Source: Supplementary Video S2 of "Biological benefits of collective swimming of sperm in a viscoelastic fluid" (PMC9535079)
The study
The authors put thawed bull (Bos taurus) sperm into a microfluidic channel (120 µm deep, 2.47 mm wide) filled with 0.7% long-chain polyacrylamide in TALP medium, which imitates the viscoelasticity of estrous cow cervical mucus. A syringe pump drives flow, and they compare how individual and clustered sperm move with and without it.

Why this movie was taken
It is one of three examples used to illustrate categories of sperm behaviour under strong flow. Flow is 5 µl/min (the supplement prints "5 µm/min", probably a misprint), equivalent to a shear rate of about 13.5 1/s. Phase contrast, 20x objective, no fluorescent marker, lower channel surface, 38.5 °C. Single narrow panel; no clock, scale bar or flow arrow is seen in the two frames checked, and the flow direction is not stated for this file. Recorded at 6.67 frames per second (about 0.15 s per frame), replayed at 7; 21 frames, so about 3 s if no frames were dropped.

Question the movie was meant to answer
How does a sperm orient and move over time in a strong flow of viscoelastic fluid?

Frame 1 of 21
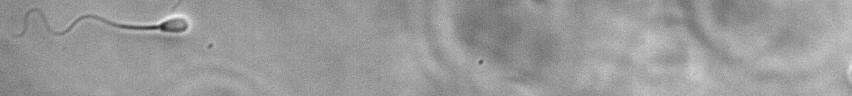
A single bull sperm is poised for propulsion near the lower channel wall, its flagellum thrown into a wave behind a head aligned roughly with the panel's long axis. The flat head carries the condensed paternal genome. Behind it, the mitochondria-wrapped midpiece and the long tail house the axoneme, where dynein motors use ATP to slide microtubule doublets and so send bends toward the tip, pushing the cell head-first. Here the midpiece and proximal tail are nearly straight, while the bends grow and tighten distally. This fits the stiffer, thicker proximal flagellum, and in other work viscous or viscoelastic media likewise confine bending to the distal tail; polyacrylamide probably contributes here. One frame cannot prove beating, but this waveform suggests an active cell rather than a limp one.

The experiment asks how this motor copes with strong shear. Near a wall, fluid moves faster farther from the surface, so drag on the tail can swing it downstream and turn the head upstream, the passive basis of rheotaxis that may guide sperm through outflowing mucus. Strong flow could instead carry the cell along or reorient it. Because the flow direction is not given, the frame cannot show whether this sperm faces upstream or downstream; its coming displacement and rotation must be read against that uncertainty.

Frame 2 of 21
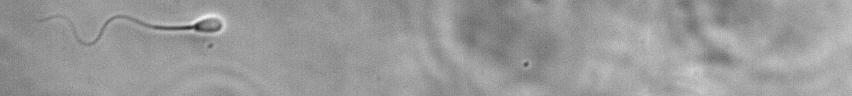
The sperm travels head-first by a little over one head length in about 0.15 s, while its tail reshapes behind it. A speck beside its path stays put, so the cell really moves along the wall. A second, apparently free particle, if it is the same one in both frames, drifts the same way and slightly farther. Flow therefore probably runs in the direction the head faces, making this cell downstream-facing, though one particle at unknown height is weak evidence. Its advance would then combine dynein-driven thrust with carriage by the fluid, in shares that cannot yet be separated.

The distal bends have changed depth and position relative to the head, supporting an active beat, while the midpiece stays almost straight. Bull sperm typically beat several times per second or faster, so sampling is too sparse to follow one wave. The body axis has hardly rotated: no upstream turn has begun, perhaps because the tail trails in line with the flow, giving drag little sideways leverage.

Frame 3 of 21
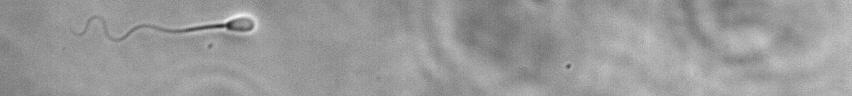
The sperm keeps advancing head-first, again by about one head length, so its progress is sustained. If its head is about 9 µm long, as in typical bull sperm, this is roughly 65-70 µm/s. The free particle drifts the same way and farther, while the wall-bound speck stays put; that strengthens the reading of a downstream-facing cell. At the stated shear, the particle's speed would place it very roughly 6-7 µm above the wall. The sperm, probably lower, would meet slower flow, so its own thrust plausibly adds to carriage, though its height is unknown.

Dynein-driven bending has remodelled the tail: the broad distal bends are replaced by shorter, tighter ones near the tip, with shallower curvature ahead. The straight midpiece now meets the head at a slight tilt, more likely beat-linked yaw than the start of a turn. With the tail still trailing upstream, no upstream reorientation is evident.

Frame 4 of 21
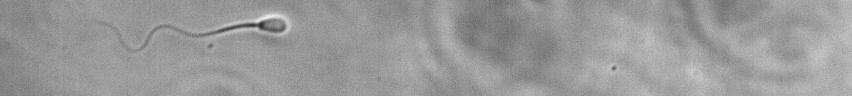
The sperm keeps moving head-first at about the same pace, slightly more than one head length, while dynein-driven bending reaches into its stiff proximal region. The midpiece, nearly straight until now, arches gently into the neck. The earlier picture of bending confined to the distal tail was therefore too strict: the mitochondrial sheath and outer dense fibres probably limit curvature there without preventing it. Farther back, one broad, deep distal bend replaces the tight pair, and the faint tip trails out straighter. Such reshaping fits an ongoing beat, although sampling cannot show whether an individual bend travelled or was replaced.

The head tilts only slightly and stays close to its line of travel, consistent with yaw that balances sideways forces from the tail. The free particle again outpaces the cell, supporting downstream-directed flow, but this does not show that the sperm is passive: the particle may lie in faster fluid higher above the wall. No upstream turn has started.

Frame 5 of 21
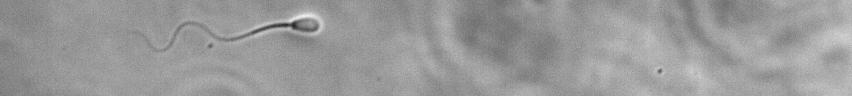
The flagellum keeps nearly the same waveform over this interval, but its bends deepen and lie slightly farther from the head. The arch behind the neck now runs into a deeper first trough, and the bends beyond it have also shifted tipward. This is the direction expected if dynein sliding starts bends near the neck and sends them toward the tip, pushing fluid back and the head forward. The shift is small, however: the tail may have bent slowly, or completed roughly whole beats between exposures and been caught near the same phase. One pair of similar shapes cannot tell these apart, and the earlier larger changes argue against a rigid, merely carried cell.

The sperm again advances a little over one head length, almost without sideways drift, and its head settles closer to the line of travel. The free particle still outpaces it. Both remain consistent with a downstream-facing cell moved by thrust plus flow, with no turn upstream.

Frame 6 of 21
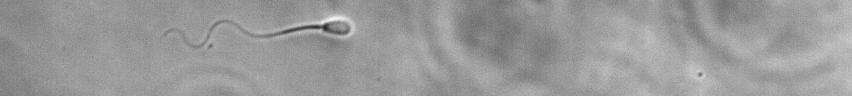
The sperm again advances about one head length, and its flagellum returns to almost the same waveform, with two deep distal bends behind a gently arched midpiece. Relative to the head, though, those bends now sit slightly closer to the neck and the first trough is shallower, the reverse of the previous small shift. Bends driven by dynein normally travel toward the tip, so the tail has probably run through nearly whole beats between exposures and been caught just short of the same phase. That favours stroboscopic sampling over slow bending, and weakens the tipward shift in the last note as evidence of wave direction.

The head tips slightly to one side and steps sideways by about a tenth of its length, small enough to be beat-linked yaw. The free particle still outruns the cell, and the tail still trails behind, so the probable downstream heading holds without any upstream turn.

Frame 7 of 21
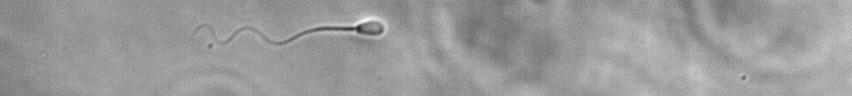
The flagellum straightens behind the neck while its distal bends crowd toward the tip, so the beat is at a clearly different phase from the last two frames. Measured from the head, every bend lies farther back, and the first trough shifts most and deepens. The bends are also closer together, as in frame 3. Bends launched near the neck by dynein would tighten like this as they ran into the thinner, more flexible distal tail, and load from the polymer solution probably adds to the effect. At this sampling rate, however, whole beats could have passed unseen. The recurring phases support a regular, active beat.

With the midpiece straight again, the head's slight tilt is gone and it lies almost along the line of travel. That reversal supports beat-linked yaw rather than flow-driven turning. The sperm advances a little over one head length, still outpaced by the free particle, so its probable downstream course is stable.

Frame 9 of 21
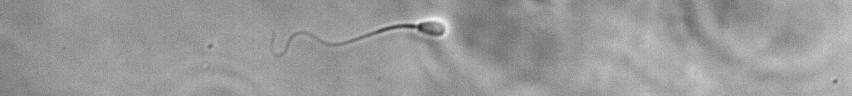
The sperm keeps its head-first course, covering a little over two head lengths in about 0.3 s with almost no net sideways drift. The cell and the free particle both take slightly longer steps in the second half, and the cell covers about two-thirds of the particle's distance each time. A small rise in flow would do this if carriage contributes much of the advance, but uneven frame timing would look the same, so thrust and carriage remain unseparated.

The flagellum is still beating: the midpiece, straight before, arches behind the neck. The distal bends first broaden, then the end of the tail folds into a sharp hook. Dynein-driven bends meeting the thin, compliant end piece probably curl it this way. The first bend behind the midpiece stays on the same side in these samples, through either similar beat phases or an asymmetric beat. The head's slight tilt returns with the arch, again favouring yaw. The tail still trails and no upstream turn begins.

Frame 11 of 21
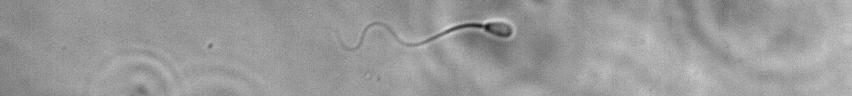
The sperm holds its head-first course, advancing about 1.2 head lengths in each 0.15 s with little sideways drift, while the flow around it becomes easier to read. The earlier free particle has left the field ahead of the cell. A second small, bright particle now passes behind the tail the same way, covering about 2.4 times the cell's distance per step, and a defocused object entering from the rear seems faster still. The wall-bound speck stays still. This spread of speeds is what shear near a wall would produce, with faster objects probably higher up, and it makes a downstream heading considerably more secure.

The sharp hook at the tail tip has opened, so it was a passing phase of the beat. The midpiece arches more and the bends behind it are deeper and closer to the neck; these then barely change while the distal bend deepens again, probably another near-repeat of beat phase. The head tilts with the arch, but the body axis shows no sustained turn.

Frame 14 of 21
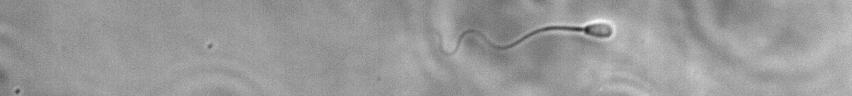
The sperm stays on its probable downstream course, covering about 3.6 head lengths in about 0.45 s, while fluid-borne objects overtake it on graded tracks. The small bright particle draws past the midpiece and head, and the defocused object, tracked from behind the tail to ahead of the head, moves about five times as fast as the cell. At the stated shear, that object is very roughly 25-35 µm up, if below mid-channel, where the sharply focused cell clearly is not. Both objects cross the cell's line by a few degrees rather than running parallel to it, so the cell is probably not simply carried: its own thrust seems to point slightly across the flow. The final step is slightly longer for cell and objects alike, so uneven timing or a flow fluctuation is likelier than extra thrust.

The flagellum keeps beating: its bends start nearer the neck, then sit progressively tipward, and the thin end piece folds into a tight hook to one side and then to the other. This fits dynein-driven waves, though undersampled. The first bend stays on one side in these frames, through an asymmetric beat or near-synchrony with the camera. The head yaws slightly without a sustained turn.

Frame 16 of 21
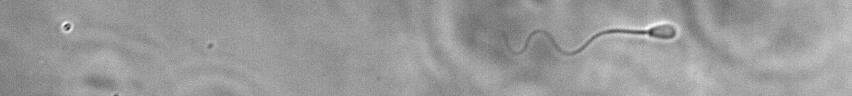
The sperm keeps its probable downstream heading, advancing a little over one head length per 0.15 s with no clear sideways drift. Three newcomers trailing it (a small dark particle, a bright-ringed one and a blurred object) move the same way at about 1.5-1.7 times its pace, while the wall-bound speck stays put. Their speeds are a little above the first particle's, placing them probably about 8 µm above the wall. The blurred object's modest speed is a caution: blur alone does not mark fast fluid high in the channel.

The first bend behind the midpiece deepens and the next two broaden out of the earlier tight hook. Then they hold almost the same shape, shifting only slightly toward the neck. A beat sampled just short of whole cycles would show this, as before, but slow bending in an asymmetric tail remains possible. The midpiece arches gently without levering the head around, so shear has still not produced an upstream turn.

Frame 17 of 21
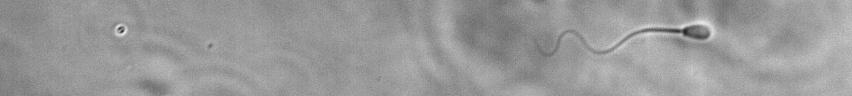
The sperm runs on downstream, probably without rolling, and covers about 1.2 head lengths in this step with hardly any sideways shift. Its head still presents a broad face, and the tail wave stays spread in the focal plane with its first bend on the same side. In other work, viscoelastic polyacrylamide medium suppresses rolling in bull sperm, and most cells instead beat in a plane along the surface (PMC8387022; PMC5466690), so the polymer may be doing that here. The head looks darker only because it crosses a darker patch of background, so its shade gives no sign of tilt, although a full roll between exposures could be missed.

The flagellum again almost repeats its shape, with all its bends only marginally tipward. Nearly whole beats between exposures remain the likelier explanation, although slow bending is not excluded. The bright-ringed particle still moves about 1.6 times as far, so carriage probably continues to contribute, and the trailing tail shows no upstream turn.

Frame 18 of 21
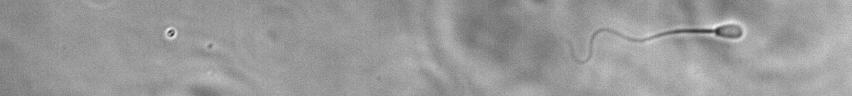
The sperm's beat has clearly moved to another phase: the first bend behind the midpiece flattens to less than half its previous depth, while curvature concentrates in the distal tail, which drops into a deep, narrow hook. The bends lie at almost the same distances from the neck as before, so their depth has changed more than their position. Dynein-driven curvature passing into the thin, compliant tail end would produce this, but a single sample cannot show how the bend got there. So large a change in 0.15 s weakens the slow-bending explanation for the preceding near-repeats. The first bend keeps its side, though only shallowly.

The head swings back into line with the midpiece, its broad face still in view, so the small yaw reverses again without a roll being seen. The cell advances about 1.2 head lengths, the bright-ringed particle still goes about 1.6 times as far, and the tail trails without any upstream turn. Progress therefore stays nearly steady across different tail shapes, as expected if flow carries much of it, although thrust averaged over whole beats would look similar.

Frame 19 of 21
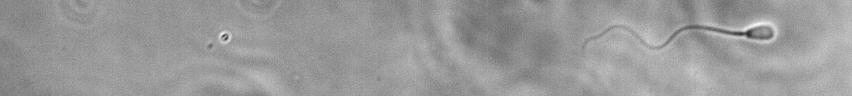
The sperm's tail swings out of its hooked phase, so the narrow distal fold was again a passing part of the beat. The arch that sat close behind the neck now peaks about one head length farther back, beyond the front half of the midpiece, which curves slightly the opposite way. The next bend more than doubles in depth and lies over half a head length farther from the neck, and the tail end opens and trails straighter. This ordered displacement fits dynein-driven curvature travelling toward the tip, though whole beats could separate the two exposures. The proximal tail can therefore take another phase: its bends are not fixed at one side and place, which weakens the idea of a permanently asymmetric beat.

The head tips slightly the other way, with its broad face still visible: small yaw, without a visible roll. The cell advances about 1.1 head lengths, and the bright-ringed particle about 1.7 times as far. That particle passes the wall-bound speck seen since the start, which still does not move. The sperm's probable downstream heading persists without an upstream turn.

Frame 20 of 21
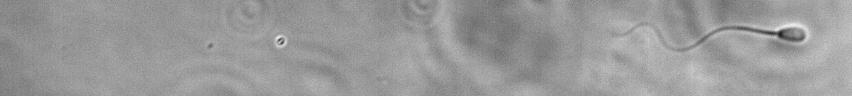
The sperm keeps its probable downstream course, advancing about 1.1 head lengths, while its flagellum nearly repeats the last waveform. The arch still lies well behind the neck, and the bend behind it is only slightly deeper and farther tipward. The bend after that barely moves relative to the neck, and the tail end straightens a little. After the large change just before, nearly whole dynein-driven beats between exposures remain the likelier reading.

The head swings back toward the midpiece's line with its broad face visible, continuing the small back-and-forth yaw without a visible roll.

The bright-ringed particle goes about 1.8 times as far as the cell. Two defocused objects, matched by their nearly unchanged spacing, go about five times as far, while the two wall-bound specks stay put. Shear therefore still acts around the cell, yet no upstream turn begins; its trailing tail probably lies too close to the flow axis to be swung around.

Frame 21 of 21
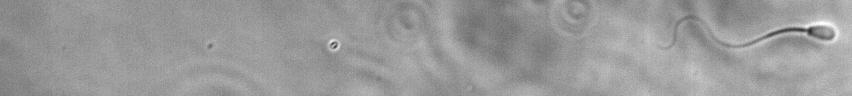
The sperm ends the movie still running head-first on its probable downstream course, advancing about 1.1 head lengths while its beat moves to another phase. The arch behind the head now peaks close to the neck. The bend that follows it is shallower and about one head length nearer the neck, while the tail end drops into a hook again. Because dynein-driven waves normally run tipward, this apparent retreat is probably another effect of undersampling, not a reversed wave. The head follows the tilt of the arch, with only slight sideways movement and its broad face still visible.

The bright-ringed particle again goes about 1.8 times as far and the blurred pair about five times, so shear persists. The ringed particle's whole track has run about 3° across the cell's, which suggests thrust aimed slightly off the flow rather than pure carriage. Over roughly 3 s, the cell has covered about 23 head lengths without turning upstream. That is probably too short a test of rheotaxis: in other work, sperm took about 5-10 s to turn after a flow reversal in watery medium, and about five times longer in a more viscous one (PMC4031982). A tail trailing near the flow axis, perhaps with rolling suppressed by polymer, could delay a turn further.

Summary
A bull sperm propels itself when dynein motors slide axonemal microtubules and bend the tail, normally sending waves tipward. Here the tail kept changing shape while the midpiece stayed nearly straight or gently arched. Over about 3 s the cell ran head-first for roughly 23 head lengths. That is near 70 µm/s if the head is about 9 µm long, at almost constant pace.

Free objects moved the same way but faster, from about 1.3 to 5 times the cell's pace, while wall-bound specks stayed put. Flow therefore very probably ran in the direction the head faced, and carriage plus thrust moved the cell. Large waveform changes (0.75-0.9 s; 1.5-1.8 s; 2.4-2.7 s; 2.85-3 s) alternated with near-repeats (0.6-0.75 s; 1.35-1.5 s; 1.95-2.4 s). That fits a regular beat sampled too sparsely to follow: bull sperm near 18 Hz in other work (PMC4667638) would beat two to three times between frames. The head yawed slightly, with no visible roll or sustained turn. The tail, trailing close to the flow axis, probably gave shear little leverage to swing the head upstream.

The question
Partly answered. This sperm stayed downstream-facing and advanced steadily with the flow, without turning upstream; the video's caption also calls it downstream swimming. Frames 1, 5, 11, 17 and 21 show the maintained heading; the free particles in frames 1-9, 8-14 and 15-21 support the flow direction. Frames 7, 18 and 19 show waveform changes that argue against a limp, merely carried cell.

The movie does not show how the cell acquired this orientation, because it was already aligned at the start. Nor can it separate thrust from carriage, since the cell's height is unknown. In the companion movie of sperm pushed back, under the same stated flow, an upstream-facing sperm is carried tail-first at a little under half this cell's pace. If both swam equally hard at equal height, carriage would be about 50 µm/s and thrust about 20 µm/s. Single fresh bull sperm swim at about 47 µm/s in 0.7% polyacrylamide without flow (PMC5466690), so thrust could be larger. One cell over 3 s is also too short to exclude a turn: published upstream turns take 5-10 s or more (PMC4031982).

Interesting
First, the tail often caught the same shape, with the first trough behind the midpiece on one side (frames 5, 11, 17 and 21). It was not fixed: the same stretch of tail curved the other way in frames 1-2 and, nearer the neck, in frames 19-20. Near-synchrony between beat and camera therefore explains the pattern at least as well as an asymmetric beat, perhaps set by calcium. Confidence is low. Recording above 100 frames per second, with and without altered calcium, would test this.

Second, the head's broad face stayed visible, so rolling may be suppressed by polymer elasticity, the nearby wall or both. In other work at least 75% of bull sperm beat in a plane without rolling in 0.4-1% polyacrylamide (PMC5466690), and non-rolling bull sperm respond less to flow (PMC8387022). That could help keep this heading. Confidence is moderate for no visible roll, low for the cause here. Fast imaging in viscosity-matched inelastic fluid, near and far from the wall, would separate these.

Third, the cell ran almost perfectly straight, yet about 3° across the tracks of the free particles, and its body axis pointed slightly off the flow to the same side. A purely carried body would be expected to follow those tracks, so this is probably the trace of thrust, while shear keeps the trailing tail nearly aligned and downstream heading perhaps metastable. Confidence is moderate for the angle, low for the mechanism. Tracking live and immotile sperm from varied starting angles, at measured heights, would test it.

